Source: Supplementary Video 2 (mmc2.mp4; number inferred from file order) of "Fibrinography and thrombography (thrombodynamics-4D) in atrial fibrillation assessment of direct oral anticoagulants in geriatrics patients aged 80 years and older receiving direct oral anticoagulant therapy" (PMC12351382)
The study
The authors use the Thrombodynamics-4D analyzer to follow fibrin clot formation and thrombin generation together in human plasma: normal pooled plasma spiked with rivaroxaban, apixaban or dabigatran, and plasma from patients aged 80 or older taking these drugs for atrial fibrillation.

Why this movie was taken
It illustrates the assay recording. A thin layer of unstirred, recalcified, platelet-poor plasma (no cells are the subject) sits in a cuvette at 37 °C, with contact activation blocked. An insert coated with immobilized tissue factor is placed in it; the block at the top is presumably this insert, though it is unlabelled. Clot is seen by dark-field scattering of red light (brighter means more scattering); thrombin is followed separately by fluorescence of a cleaved substrate (AMC). This single greyscale panel looks like the scattering channel, but that is not stated. Which plasma or drug is shown is also not stated. The assay takes one image per minute for 1 h; the movie has no clock or scale bar, and its playback timing is not given.

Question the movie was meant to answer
Where and when does signal appear in the plasma, and how does it change over space and time?

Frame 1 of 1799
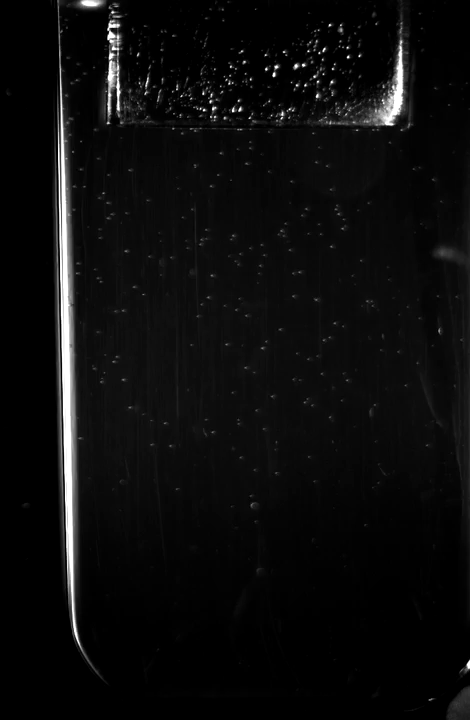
The system is a thin, still layer of human plasma holding soluble fibrinogen and inactive clotting factors, with a tissue factor-coated surface, presumably on the end of the inserted block, standing in for a damaged vessel wall. From other work, tissue factor binds factor VIIa and activates factors X and IX. Factor Xa with factor Va then makes a first trace of thrombin, which cuts fibrinogen into fibrin. Because tissue factor cannot leave the surface, clot farther out must be sustained by diffusing factors and by thrombin's feedback through factors V, VIII and XI, while antithrombin, TFPI and protein C restrain it. Rivaroxaban and apixaban block factor Xa and dabigatran blocks thrombin, so the assay asks how long clotting takes to start, how fast it spreads, and whether it also ignites away from the activator. Which drug, if any, is present here is not stated.

At this moment the plasma is still liquid as far as scattering can show: it is dark right up to the insert edge, with no fibrin band there. Early proteases may already be forming unseen. The scattered specks are probably microbubbles or particles rather than clots.

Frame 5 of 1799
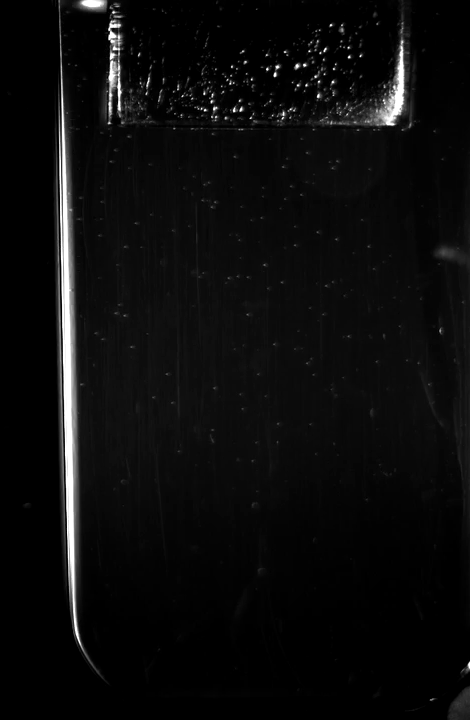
The plasma is still in its lag phase. Scattering has not risen at the tissue factor surface or farther out, so fibrin, if any has formed, is too sparse to detect. This interval is a tiny part of the movie, so the lack of clot says nothing yet about whether a drug is delaying it. Any factor Xa or thrombin made at the insert is presumably still being held back by inhibitors.

The free specks show that the plasma is fluid: most have changed position and they are already fewer, while a few marks farther from the insert have stayed exactly where they were and are probably stuck to the cuvette. The moving specks are probably microbubbles or particles rising, settling or carried by residual flow from filling, though their direction cannot be followed here. If a fibrin network forms around such particles and they stop moving, that would mark local gelling.

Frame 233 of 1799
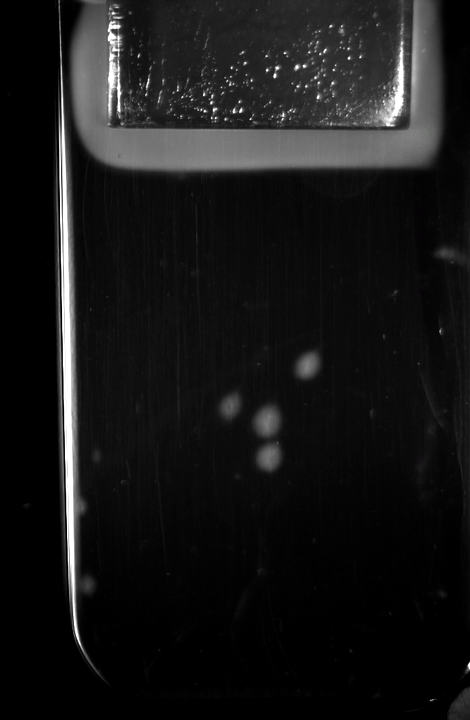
The plasma has left its lag phase: thrombin is now turning fibrinogen into a fibrin gel that starts at the insert and spreads outward. A scattering layer appeared along the insert's lower edge by about frame 10 and then along its sides and over its face, so the activating surface probably includes more than the end. Its sharp front slowed mainly in the first two-thirds of the interval and then settled to a nearly steady pace, as expected when spread no longer depends directly on the surface. Because tissue factor is fixed, the advance probably depends on diffusing factor IXa and thrombin, with feedback through factors V, VIII and XI and inhibitors limiting its reach.

Far ahead of this front, separate clots ignited early. Four grew from faint points already visible by about frame 70 into diffuse patches while being carried by slow flow, at first several times faster than the front advanced, so the plasma around them was still liquid; their movement had nearly died away by the end. Fainter clots followed near both side walls. These are spontaneous clots, perhaps seeded by procoagulant microparticles or by circulating factors IXa and XIa, as found in patient plasmas (PMC3909194). The original specks mostly cleared early without being trapped, so they were not obvious seeds. Any anticoagulant present has not prevented either process.

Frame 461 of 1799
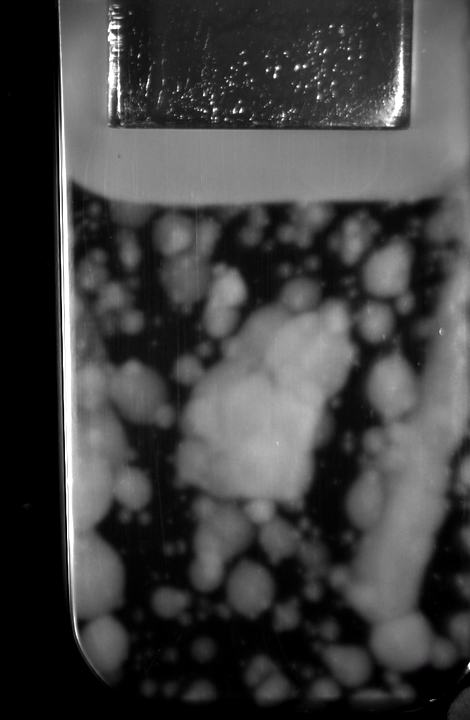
Spontaneous clotting has now overtaken growth from the tissue factor surface and become the main route to fibrin. The four early clots expanded, met and merged into one large mass, while new foci kept appearing across the plasma, including just ahead of the main front. A strand of faint foci near one side wall fused into a long ridge while it drifted slowly away from the insert. The ridge also extended back toward the insert, then came to rest by about frame 340 and thickened. The insert clot reached the side walls. Its leading edge kept the steady pace of the earlier front, then seemed to speed up at the end as it met foci just ahead.

Such widespread, staggered ignition suggests that much of the plasma is near its clotting threshold, with dispersed seeds such as microparticles or factor XIa crossing it at different times. Each focus then probably spreads by local thrombin feedback. The ridge moved while it formed, so at first it was suspended in liquid plasma rather than fixed to the wall; growing fibrin may then have anchored it, as it may have anchored the early clots, which now hold their places. Dark gaps mark plasma without detectable gel. Apparent overlaps may be clots at different depths. Any anticoagulant present is not suppressing this self-sustained clotting, though which plasma this is remains unknown.

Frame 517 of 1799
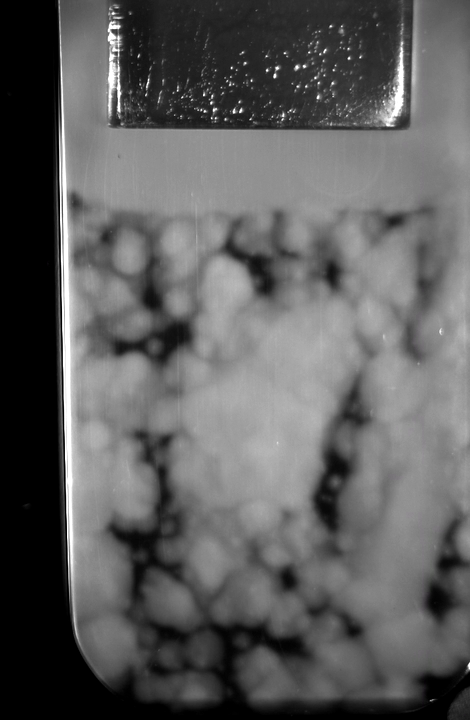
The plasma is passing from scattered clots to a nearly continuous fibrin gel, mostly by filling in between foci already present rather than by the tissue factor front sweeping outward. Small clots in the liquid gaps enlarged and brightened where they stood, then met their neighbours and the central mass. The insert clot advanced only slightly, and its sharp edge is being lost as foci just ahead fuse with it.

Short gaps probably close readily because thrombin and upstream factors can diffuse in from several clots, overcoming local inhibition. The central mass gained little brightness while fainter clots caught up with it, which suggests that its fibrinogen is largely converted and the younger gels are still polymerizing or thickening through the layer's depth. Its edge beside the ridge hardly moved, so that gap is narrowing mainly through foci inside it and clots opposite. The remaining dark pockets show that gelation is incomplete, though scattering cannot reveal whether thrombin is already there.

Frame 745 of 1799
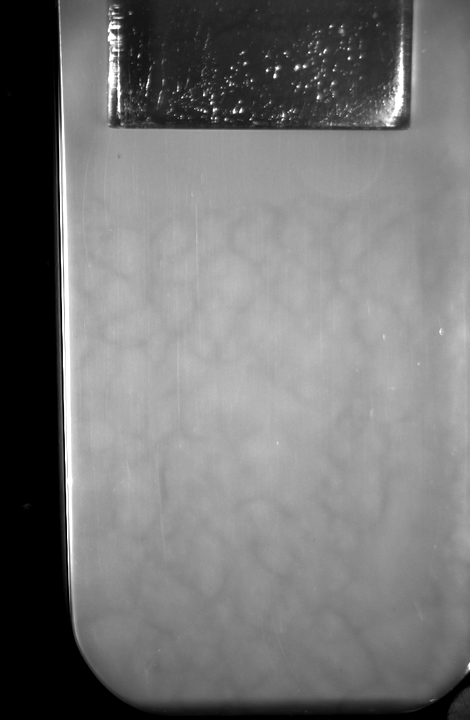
The fibrin gel has closed across the whole visible plasma layer, so clotting as scattering reports it is nearly complete. The liquid pockets shrank quickly, first to isolated remnants where the gaps had been widest, with a few small clots still enlarging inside them, and then vanished by about frame 625. Over the last half of the interval the steep rise gives way to a slow one, with the gel brightening by only a percent or two. This fits most fibrinogen having been used, while thrombin may still be active unseen.

The gel keeps a record of how it formed. Close to the insert it is smooth, laid down by one advancing front, whereas farther out it is a mosaic of former clots outlined by faint darker seams. The tissue factor front therefore never swept the distant plasma. The seams stay put, as expected in a set network. They may hold less fibrin or finer, weaker-scattering fibres, because late gelation there probably occurred with more thrombin and depleted fibrinogen. No region darkens again, so there is no sign of lysis.

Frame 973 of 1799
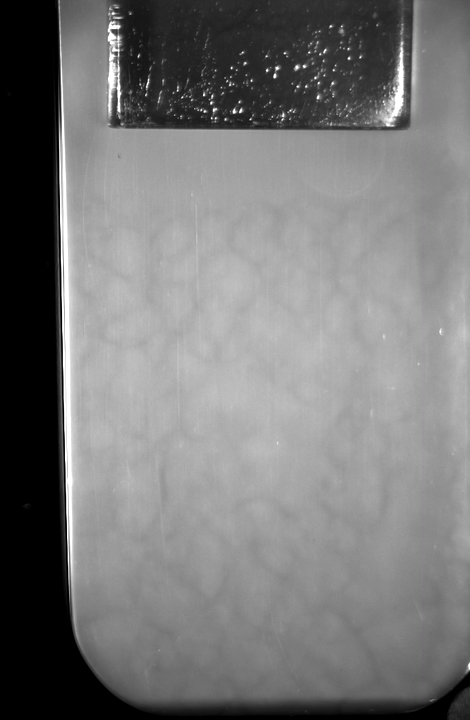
The fibrin gel holds its shape while slowly brightening: no new clot, moving front or reopened liquid pocket appears, but scattering rises by nearly 3% across the layer, both beside the insert and far from it. Space-filling had already finished, so this gradual rise probably reflects late maturation of the network, such as remaining fibrinogen joining fibres or fibres thickening side by side, though a small drift in imaging cannot be excluded.

The darker seams between former clots persist in the same places instead of filling in. This weakens the idea that they are merely slow to finish gelling, and favours a lasting difference in fibrin density or fibre thickness, fixed when neighbouring clots met. The gel also neither pulls away from the insert or walls nor dissolves. That is expected in platelet-poor plasma, where few platelets are available to contract fibrin and, without endothelium or an added activator, little plasmin is likely to form. Thrombin may still be cleaving the fluorescent substrate, and factor XIIIa may be cross-linking the fibres, but neither would necessarily show here.

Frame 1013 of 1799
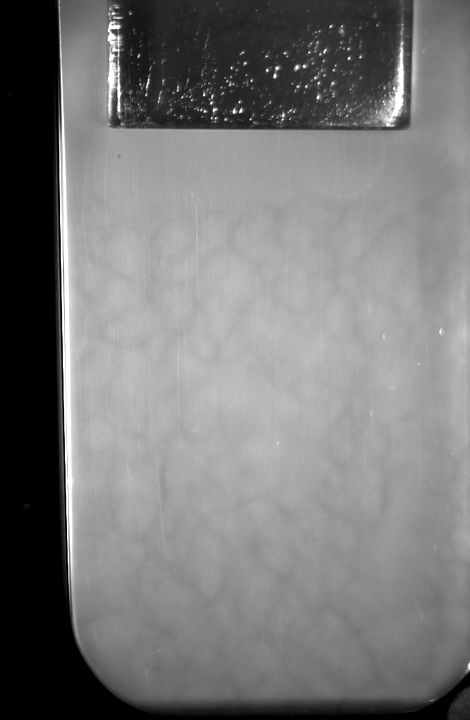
The fibrin gel did not visibly change: the smooth layer beside the insert, the mosaic of former clots and the seams between them all keep their positions and contrast. Fibre assembly, local dissolution and contraction, if any continue, are therefore too slow or too slight to show over this short interval.

The fully gelled plasma has probably used up most of its clottable fibrinogen, so scattering is now a poor guide to the enzymes upstream. Thrombin could still be active, some of it bound to fibrin, or largely neutralized by antithrombin, and the gel would look the same. Any anticoagulant effect has to be judged from the earlier lag, the front's speed and the timing of spontaneous clots, rather than from this plateau.

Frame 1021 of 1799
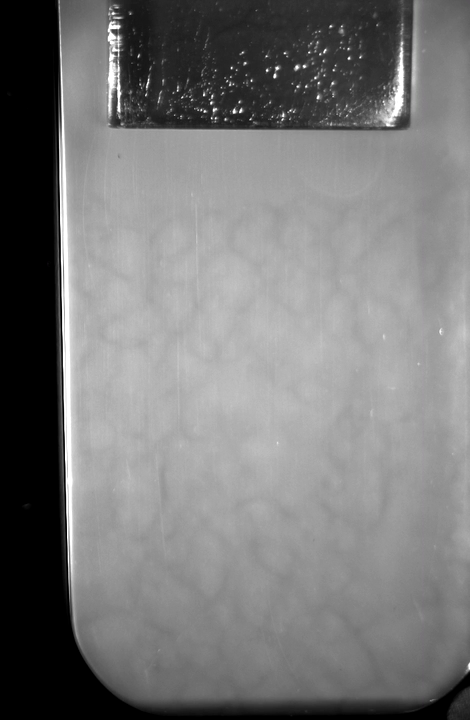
The fibrin gel did not visibly change. The smooth layer next to the insert and the seams between former clots stay in place, including near the side wall, and small differences in seam contrast are no larger than image noise. If the movie spreads the one-hour recording evenly, this interval lasts only about a quarter of a minute. Its stillness therefore adds little evidence about slow processes such as late fibre thickening, factor XIIIa cross-linking or fibrinolysis.

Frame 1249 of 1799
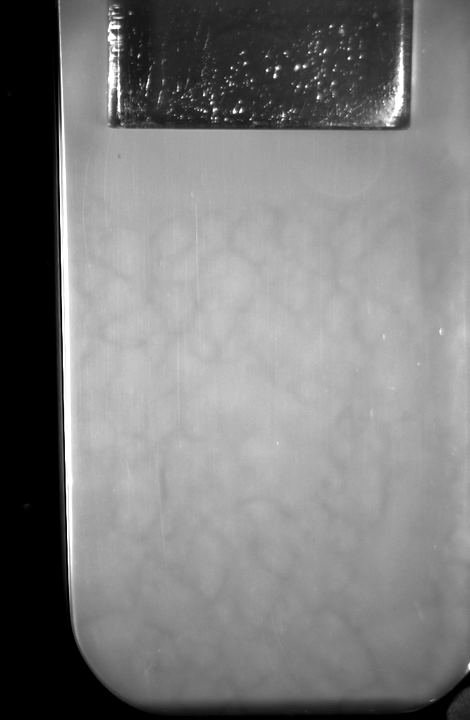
The fibrin gel stays fully set, and its slow brightening continues: scattering rises by about another 2% across the layer, more than the brief flicker between images can explain. The seams between former clots keep their courses without measurable shift, and the smooth layer stays against the insert with no gap opening. If the movie spreads the hour evenly, the interval lasts seven or eight minutes, so this stillness of form carries more weight than in the last two notes.

The network therefore keeps its shape over minutes, with no detectable contraction or lysis. The even rise is probably maturation of existing fibres, or the last fibrinogen adding to them, rather than new clots; a small imaging drift is possible. Factor XIIIa is probably cross-linking the fibres too, which need not change scattering much. Small proteins such as thrombin can still diffuse through the gel's pores, but they cannot even out the mosaic, because polymerized fibrin does not move and little fibrinogen probably remains to fill the seams. The pattern thus preserves where clots met, not where thrombin is now.

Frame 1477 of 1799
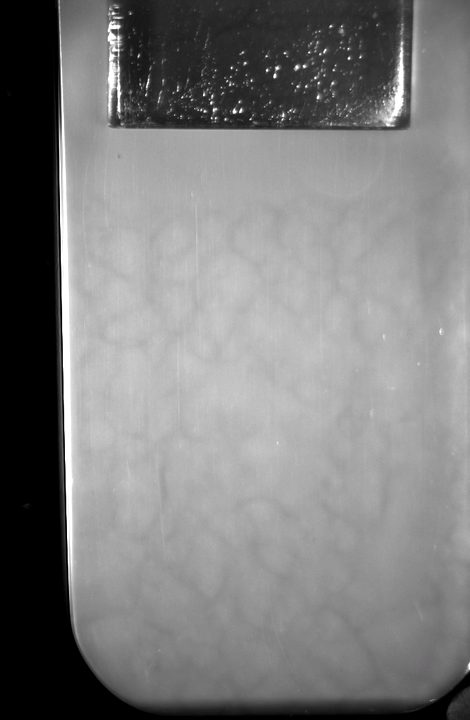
The fibrin gel keeps its form while brightening slightly further. The seams between former clots keep their courses and junctions and the smooth layer stays against the insert; overall scattering drifts up by about 2%, partly hidden by flicker between neighbouring images. If the movie spreads the hour evenly, the gel has now been closed for nearly half an hour, longer than it took to fill the plasma once spontaneous clots appeared.

This long, slowly rising phase argues against appreciable lysis, which should lower scattering, but it leaves room for slow fibrin addition or fibre thickening. Plasma contains plasminogen, but without added activator little plasmin is expected, and α2-antiplasmin, some of it cross-linked to fibrin by factor XIIIa, would restrain it. In unstirred plasma no load tests the network, so the frames show that it keeps its shape, not how strong it is. Thrombin may meanwhile be declining as antithrombin neutralizes it, which scattering would not reveal.

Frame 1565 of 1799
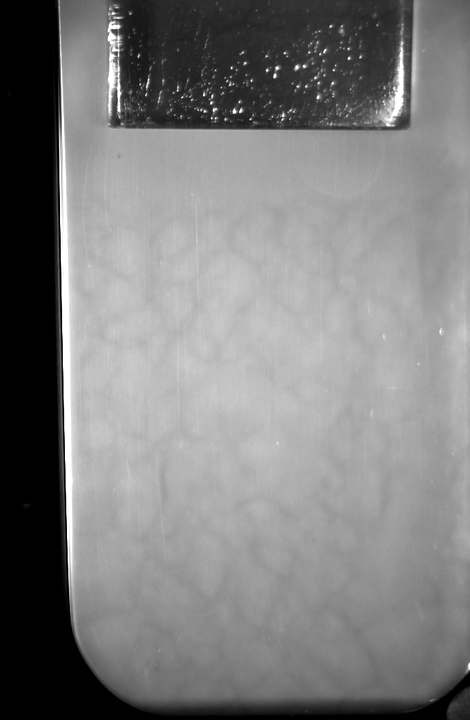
The fibrin gel did not visibly change. The seams between former clots keep their courses and junctions, including beside the side wall, the smooth layer remains joined to the insert, and any further brightening is smaller than the flicker between images. If the movie spreads the hour evenly, this adds only about three minutes to the set phase, so it extends the evidence against visible lysis or retraction without sharpening it.

The nearly constant scattering says that the fibrin network's bulk structure is holding, probably because little clottable fibrinogen remains and plasmin activity is low. It cannot exclude small changes, since light scattered repeatedly within a dense gel could make modest gains or losses of fibrin hard to see. Whether thrombin is still active or already neutralized would have to come from the AMC channel.

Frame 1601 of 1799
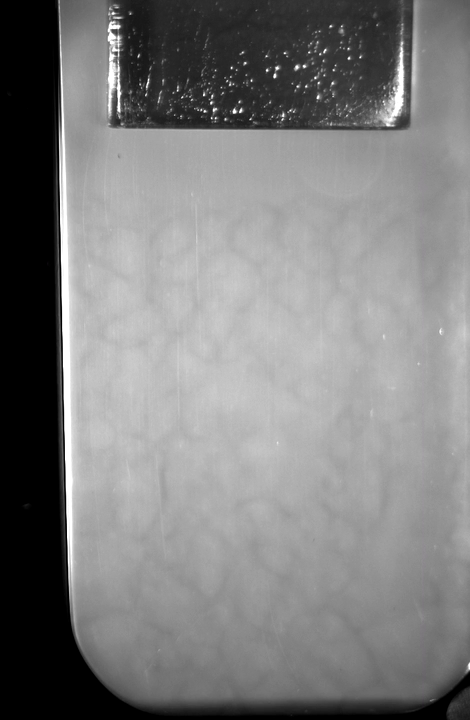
The fibrin gel did not visibly change. The seams between former clots, including those beside the side wall, keep their courses, the smooth layer stays joined to the insert, and the faint brightness differences come and go like image flicker. If the movie spreads the hour evenly, the interval covers little more than a minute, so it barely extends the record of a set gel.

The persisting mosaic still fits a network whose fibrin is fixed in place, with probably too little fibrinogen left to build on it much and too little plasmin to erode it. Thrombin and its inhibitors may still be reacting within the gel's fluid-filled pores, but the scattering gives no sign of this either way.

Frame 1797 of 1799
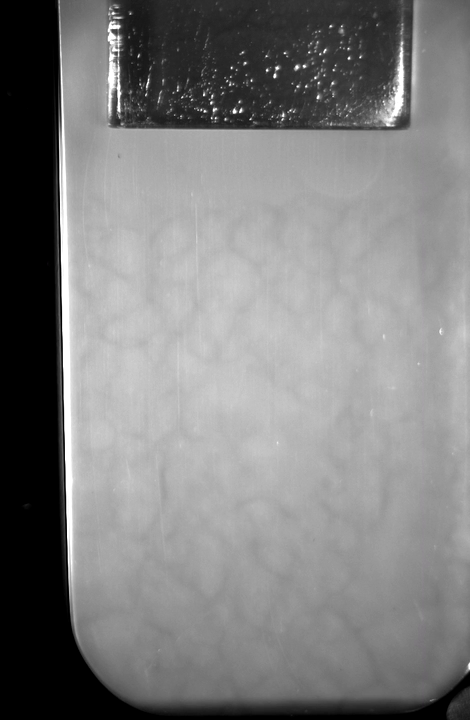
The fibrin gel keeps its form to the end of the recording. The seams between former clots keep their courses and junctions and the smooth layer stays joined to the insert, while scattering creeps up by just under 1%, more slowly than before. If the movie spreads the hour evenly, this adds about six or seven minutes to a set phase that fills roughly the last two-thirds of the recording. Over that phase the gel brightened by about a tenth, nearly evenly, with no visible lysis or retraction. Slow fibre thickening or the last fibrinogen being added would fit, though imaging drift could contribute.

The final gel therefore still records two routes to fibrin: a front from immobilized tissue factor that laid down only the layer near the insert, and spontaneous clots that gelled the distant plasma. That much spontaneous clotting suggests procoagulant seeds in the plasma, with inhibition too weak to contain them. Their identity, the plasma and any drug remain unknown, and how long thrombin stayed active cannot be read from scattering.

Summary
In this still plasma layer, tissue factor fixed to the insert probably starts factor Xa and thrombin production, and thrombin turns fibrinogen into light-scattering fibrin. Times assume the hour is spread evenly over the movie (about 30 frames per minute).

The plasma was liquid at the start. Fibrin appeared at the insert by about frame 10, and its sharp front slowed until about frame 180 (6 min), then advanced at a nearly steady pace. Separate clots were already visible far ahead of it by about frame 70 (2 min) and drifted in slow flow as they grew. By frame 461 (about 15 min), these spontaneous clots had enlarged, merged and become the main route to fibrin, while the front covered only the plasma near the insert. By frame 517 (about 17 min), neighbouring clots were closing the gaps between them. The visible plasma had gelled by roughly frame 625 (about 21 min).

The gel then held its shape to the end, without visible lysis or retraction, while its scattering rose slowly by about a tenth. Clottable fibrinogen was probably largely spent and plasmin activity low. Darker seams still mark where clots met.

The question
The movie partly answers the question. It clearly shows where fibrin appears: first at the insert's edge and sides, then at many scattered foci, including along the side walls. It also shows the sequence: none at frame 1, front and early foci by 233, widespread foci at 461, gaps closing at 517, complete gel by 745, and only slow, even brightening after that. Spontaneous clotting, not the tissue factor front, filled most of the plasma.

Two companion recordings put this in context, if their frames run at the same rate. Their fronts had advanced a similar or slightly smaller distance by frame 361, but distant clots were not evident until about frames 430 to 490. What sets this plasma apart is therefore early spontaneous ignition rather than a much faster front. Absolute times and front speed remain uncertain without a clock or scale. Thrombin is not seen, and with plasma and drug unidentified, the movie cannot show an anticoagulant effect.

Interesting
1. Seams between former clots persist for over half the movie without measurable movement. They could hold less fibrin or thinner fibres, laid down where fibrinogen was running low. I am confident that they persist, but unsure of the cause. Confocal imaging of labelled fibrinogen, or electron microscopy across seams, would test this.

2. Spontaneous foci ignite at staggered times, including just ahead of the front, and some form a ridge near the side wall. The ridge drifted until about frame 340, so it probably began as a suspended strand rather than by activation on the wall. In patient plasmas, such clots were mostly traced to circulating factors IXa and XIa with microparticles (PMC3909194), and tissue factor-bearing microparticles can also cause them (PMC7259734). The pattern is clear, the seeds here a guess. Ultracentrifugation and blockade of factor XIa, factor IXa or tissue factor could separate these.

3. The set gel keeps brightening, by about 10 to 11% in every region between roughly frames 616 and 1790. In a companion recording the insert clot also brightens after it forms while the liquid plasma ahead stays dark, which makes lamp drift less likely. Fibres may be thickening, or the last fibrinogen may be joining them; light scattered from the growing gel could add to it. I am confident of the rise, not of its cause. Turbidity at several wavelengths and a clottable fibrinogen assay over time would help.

